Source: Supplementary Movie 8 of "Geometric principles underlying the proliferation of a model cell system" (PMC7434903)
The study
The authors grow L-forms of the bacterium Bacillus subtilis (variants without a cell wall, which divide without the usual FtsZ-based machinery) in microfluidic channels of different widths, and follow their growth, chromosomes and division.

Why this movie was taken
It belongs to a set examining where L-forms divide relative to their chromosomes in wide channels. The cell is strain 4739 (LR2 ΩamyE::neo hbsU-gfp) in a 1.8 µm wide channel (Chip No. 7) moulded in agarose, with fresh medium flowing past the channel ends. No DNA replication inhibitor is mentioned for this movie. Single panel: bright field in grey, overlaid with HU-GFP in green, a DNA-binding protein that marks the chromosomal DNA (nucleoids). In this paper, nucleoid images were often brightened to saturation to show dim DNA. The channel runs vertically. 25 frames; no clock is visible. The interval for this file is unconfirmed (the companion Movie 7 is 5 min per frame). The related figure has a 5 µm scale bar.

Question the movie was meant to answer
As an L-form grows in a wide channel, how do its outline and its DNA change, and how is any division positioned relative to the DNA?

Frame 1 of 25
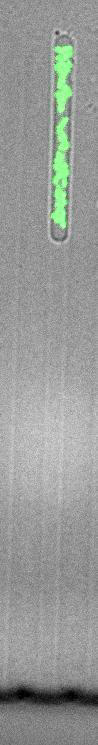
The subject is a single *B. subtilis* L-form, a bacterium living without its cell wall. Only a fluid membrane bounds its cytoplasm, so it cannot set its own rod shape, and the agarose channel does that for it. The cell fills the channel's width as a straight cylinder with rounded ends, roughly ten times longer than wide, or somewhere near 20 µm if it spans the full 1.8 µm.

L-forms are known to divide without the FtsZ machinery. Excess membrane synthesis raises surface area relative to volume until the envelope can deform and pinch off. Confinement in a tube keeps that ratio high, while chromosomes go on replicating and separating inside. The experiment asks whether division, when it comes, falls between nucleoids or ignores them.

At present the cell is intact and carries many chromosome copies. HU-GFP marks lumpy DNA masses along almost its whole length, with one clear break about a third of the way along and a short DNA-free cap at the pole facing the empty channel. Beside the break the nucleoid zigzags from side to side, as DNA with spare width could do. Brightening to saturation may hide narrower gaps. The membrane outline shows no constriction, even at the break, so DNA separation here is not yet accompanied by visible division.

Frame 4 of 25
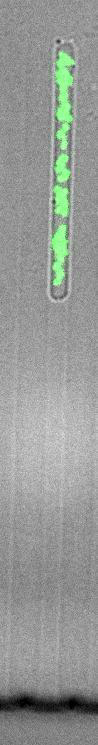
The L-form is growing fast, and its chromosomes are spreading with it. The cell has lengthened by about a quarter in three frames at constant width. One pole stays in place while the other advances into empty channel. This does not show growth at that tip: new membrane and cytoplasm could be added anywhere and still push the free end forward. If the interval were 5 min, as in the companion movie, length would double in roughly 45–50 min.

HU-GFP-marked DNA keeps pace, filling the added length and leaving only a short DNA-free cap at the advancing pole. The nucleoids now form several masses, with clear gaps through the middle and toward the free end. The first break nearly closed before gaps reopened, so it was probably not a settled boundary between sister chromosomes. Ongoing segregation, with nucleoids free to shift in the wide tube, could explain this. The membrane stays smooth and unconstricted beside every gap, so DNA separation has not yet brought visible division.

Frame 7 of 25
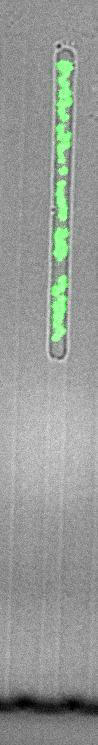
The L-form keeps elongating, and one of the gaps between its chromosomes is settling into a lasting boundary. The cell lengthened by roughly a fifth, at constant width. The last step looks slower, but one interval cannot establish that growth is slowing.

The gap nearest the advancing pole persists throughout, staying at about 70% of the cell's length from the stationary pole while its width doubles, so its neighbouring nucleoids are probably well-separated sisters. Its DNA is carried along in proportion to elongation, which fits growth spread through the cell better than addition at the tip alone, though segregation could also move the DNA. The next break, near 55%, keeps its place but opens and then shrinks almost to nothing, so it is not yet a secure boundary. Nearer the stationary pole, a gap opens and closes within two frames, while a small DNA patch sits between larger masses, perhaps the bright part of a thin link. Segregation there looks less settled.

The membrane runs straight past even the widest gap. DNA-free space alone has not yet triggered visible constriction.

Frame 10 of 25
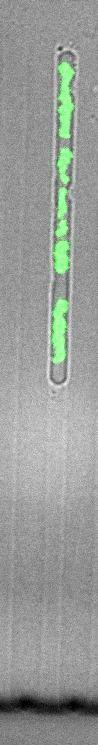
The L-form has begun to deform its membrane, while elongation has slowed. The cell gained only about 7% in length, with almost none in the first step, compared with about a fifth over the previous three frames. The cause is unclear.

A small notch has appeared on one flank, a little before mid-length from the stationary pole, beside a thin, nearly broken stretch of DNA. It is present in the last two frames and stays at the same place along the channel while the cell lengthens. The flank was smooth there before, so the membrane has newly folded inward. Excess membrane would allow this, but a fixed position also fits something at the channel wall pressing on or pinning the envelope. The opposite flank also bends slightly at the widest DNA gap, but the cell is not pinched through at either site.

That gap nearly doubled in width, outpacing elongation and favouring active separation of its flanking nucleoids. A new gap opened nearer the stationary pole, and the gap near mid-length narrowed almost shut.

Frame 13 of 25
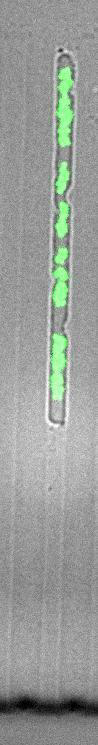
The L-form has resumed elongating while its chromosomes separate into more discrete masses and its membrane buckles further. Length is flat at first, then rises about 5% and 7% in successive steps, so the earlier slowing was a pause.

The mid-cell notch deepens without moving along the channel, and DNA slides past it until a break in the DNA lines up with the notch and opens into a gap. Their alignment could mean that the fold excludes DNA, or that DNA-free cytoplasm yields more easily.

A second indentation appears on one flank near the distal edge of the widest gap. This gap has stayed near 70% of cell length without widening much, so segregation there has stalled. Both dents are one-sided, which argues against a contracting ring. Surplus membrane folding inward is one explanation; a local obstruction or pinning point at the channel wall is another, and would better explain why the notch keeps its place while the contents move. Neither dent has visibly divided the cell.

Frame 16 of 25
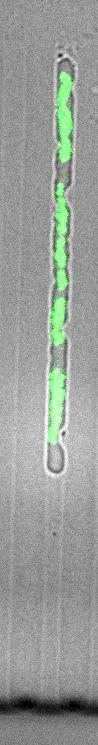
The L-form keeps growing, about 12% longer over three frames, and its contents slide past dents that barely move. The two clearest DNA gaps stay near 27% and 72% of cell length, as expected if growth is distributed along the cell. The two deepest dents instead hold their places along the channel, even though the nearly stationary pole itself creeps a little toward them, so nucleoids pass them. The break beside the mid-cell notch closes as DNA threads through, and by the end DNA also fills the second dent and narrows there. Shallower dents now mark both flanks elsewhere.

Dents fixed against the channel while cytoplasm moves suggest local obstruction or pinning at the wall, perhaps with surplus membrane letting the envelope yield there. A third dent shows how this can happen. A particle at the advancing pole stays nearly in place as the pole pushes past and regains its width, leaving a one-sided neck with a DNA-free lobe beyond it. The other dents could arise similarly, though no particle is visible there now. Dents therefore need not mark boundaries between chromosomes, and no division has occurred.

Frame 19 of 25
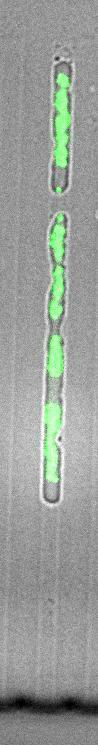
The L-form has divided, and the mid-cell notch was the site. The cell lengthens about 5% more while the notch, still at its fixed place in the channel, deepens into a narrow neck as the opposite flank also folds in. The neck then gives way within the last interval, leaving two cells of roughly 30% and 70% of the combined length. A space about one cell width opens between them and the summed length drops slightly, as expected if severed membranes retract into rounded poles.

The cut misses the middle of the large DNA-free gap next to it and falls at its distal edge, where a small DNA patch, just separated from the larger mass, lay in the neck. Afterward each new pole holds a speck of HU-GFP, each smaller than that patch. Scission has therefore probably bisected the patch, although part of the distal speck could be the tip of the larger mass, and dim links could be hidden.

Whatever first placed this dent, it led to division. The longer daughter is beaded near its new pole, suggesting slack membrane. Its DNA slides away from the cut, bringing a gap into line with the second dent, which remains unsevered.

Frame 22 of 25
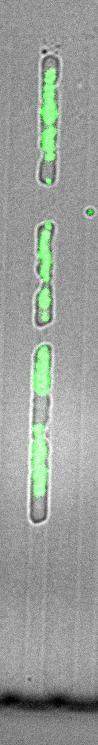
The longer daughter has divided again, at the second dent, making three cells. Its neck narrows first, then gives way within the last interval, splitting it into roughly 38% and 62%. The new poles round up about one cell width apart, with a small drop in summed length like that at the first scission. This dent had also kept its place in the channel since it formed.

The cut again misses the widest DNA-free gap, now intact in the distal daughter, and falls where only a thin break separated a small HU-GFP patch from a large nucleoid. That nucleoid tapered into the neck beforehand and is shorter and blunt afterward, so DNA was probably drawn in and recoiled, or was pushed back by the rounding pole. Membrane shape seems to choose the site more than DNA absence.

The distal daughter straightens and slides away, so its free pole's final jump is mostly displacement. The dent at the particle relaxes to a shallow one, so a dent need not go straight on to division. The middle cell stays beaded, and its deepest neck remains close to the same part of the channel although the cell's distal end was cut free. Elongation is negligible. The small HU-GFP sphere alongside entered view through drift, rather than being shed.

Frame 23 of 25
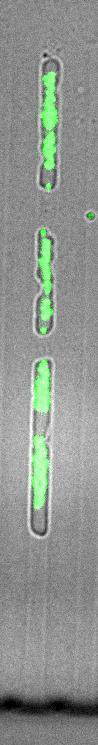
The three L-form daughters are drifting apart without dividing again. After allowing for a small shift of the whole field, the distal daughter has slid toward the open channel at almost constant length, and the space behind it has widened. Because both its poles moved about equally, this is displacement rather than growth, probably from medium flow or relaxation after scission. Total length changed little, within measurement error, although the cell nearest the original stationary pole may be slightly longer.

In the distal daughter, the DNA-free gap has shortened by roughly a quarter, because the nucleoid on its near side came forward more than the nucleoid beyond it. The far nucleoid's narrow tip still reaches through the shallow dent at the particle, so DNA continues to pass that place as the cell slides. Nucleoids can thus approach again without a fixed boundary, and the envelope is not pinched.

The middle cell stays necked. It has slid a little through its neck, which keeps its place in the channel, with DNA now running through it. HU-GFP specks persist at the new poles, leaving open whether they are stranded DNA or connected by dim links.

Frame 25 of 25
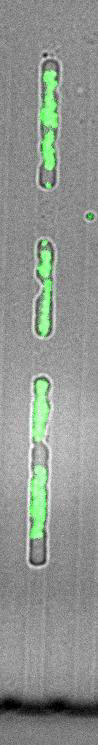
The distal daughter is narrowing again at the particle that had already dented it. As it slides away and lengthens by about 7%, its envelope is squeezed at the same place in the channel as before. The neck deepens over the first interval and then holds, no tighter than the earlier neck at this particle. First the DNA-free gap lies in it; then the gap moves on and the next nucleoid's tip slides up to it. The neck is therefore tied to the obstruction rather than to a chosen place between chromosomes. No space has opened, so a third division is not shown.

The middle cell shortens by about 8% because its proximal end advances while its distal end hardly moves. Its neck stays fixed in the channel, so the cell is passing through it: the proximal lobe shrinks, and HU-GFP-marked DNA shifts within the neck until the distal polar speck joins the main mass. Cytoplasm has probably flowed through too, so the neck remains open. The proximal cell is static.

The movie ends with three cells and two divisions. Both cuts fell at dents fixed in the channel, supporting local membrane deformation, more than DNA-free space, as what sets the division site.

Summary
This wall-less *B. subtilis* L-form has only a fluid membrane, so the channel gives it its rod shape. Division probably depends on surplus membrane deforming and pinching, as known from other L-form work (PMC5390494). If frames are 5 min apart (unconfirmed, but growth per frame resembles that in the companion 5 min movie), the movie lasts about 120 min.

The cell lengthened about 50% by frame 7 (30 min) and doubled by frame 16 (75 min). HU-GFP-marked chromosomes spread with it, and gaps between them opened, moved and sometimes closed. The membrane stayed smooth through frame 7. One-sided dents appeared from frame 9 (40 min) and stayed fixed in the channel while DNA slid past. The mid-cell dent became a neck and severed between frames 18 and 19 (85–90 min). The second dent severed between frames 21 and 22 (100–105 min), making three cells. Summed length then changed little. By frame 25 (120 min) the distal daughter was squeezed again at a particle that had dented it earlier, while the middle cell slid through its own fixed neck, but no third division was seen.

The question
The movie answers partly. The outline went from a smooth cylinder (frames 1–7) through dents (9–16) to necks and three unequal cells (19–25). DNA changed from a lumpy, nearly continuous column to shifting masses with DNA-free gaps. Neither division bisected a large gap: the first fell at a gap's distal edge, where a small DNA patch lay in the neck and a speck then appeared at each new pole (frames 18–19), and the second beside a thin DNA break (frame 22), leaving the widest gap intact. Membrane deformation therefore predicted division better than DNA absence, although the dent at the particle relaxed and returned without dividing. The authors title this movie as an example of chromosome bisection, which fits the first cut best. This is one cell with two divisions. Saturated HU-GFP hides true nucleoid edges and dim links, so the frames alone do not prove that DNA was cut.

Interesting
First, the dents stayed in place along the channel as cells and cytoplasm moved, and two became division sites. A particle visibly made one dent, and another dark particle sat beside the wall opposite the future mid-cell notch in frames 3–8. Channel irregularities or debris may seed constriction. I am confident of the fixed positions, less of the cause at the two cuts. Imaging empty channels, or moulding in small bumps and mapping divisions, would test this.

Second, HU-GFP specks lay at the new poles after the first cut, and a nucleoid that tapered into the second neck was blunt afterward. Scission may trap or cut DNA, since L-forms might lack effective protection of the chromosome at these sites. My confidence is moderate for the first cut and low for the second. Unsaturated, faster imaging with a membrane dye, tagged chromosomal loci and a DNA-damage reporter would help.

Third, elongation nearly stopped around the divisions, with summed length almost flat from frame 19 to the end, although the distal daughter lengthened while the middle cell shortened. Stress, light damage, poor nutrient supply, membrane retraction or recovery of width could explain this. The plateau is fairly clear, its cause is not. Varying light dose and flow while measuring volume and membrane area would separate these.

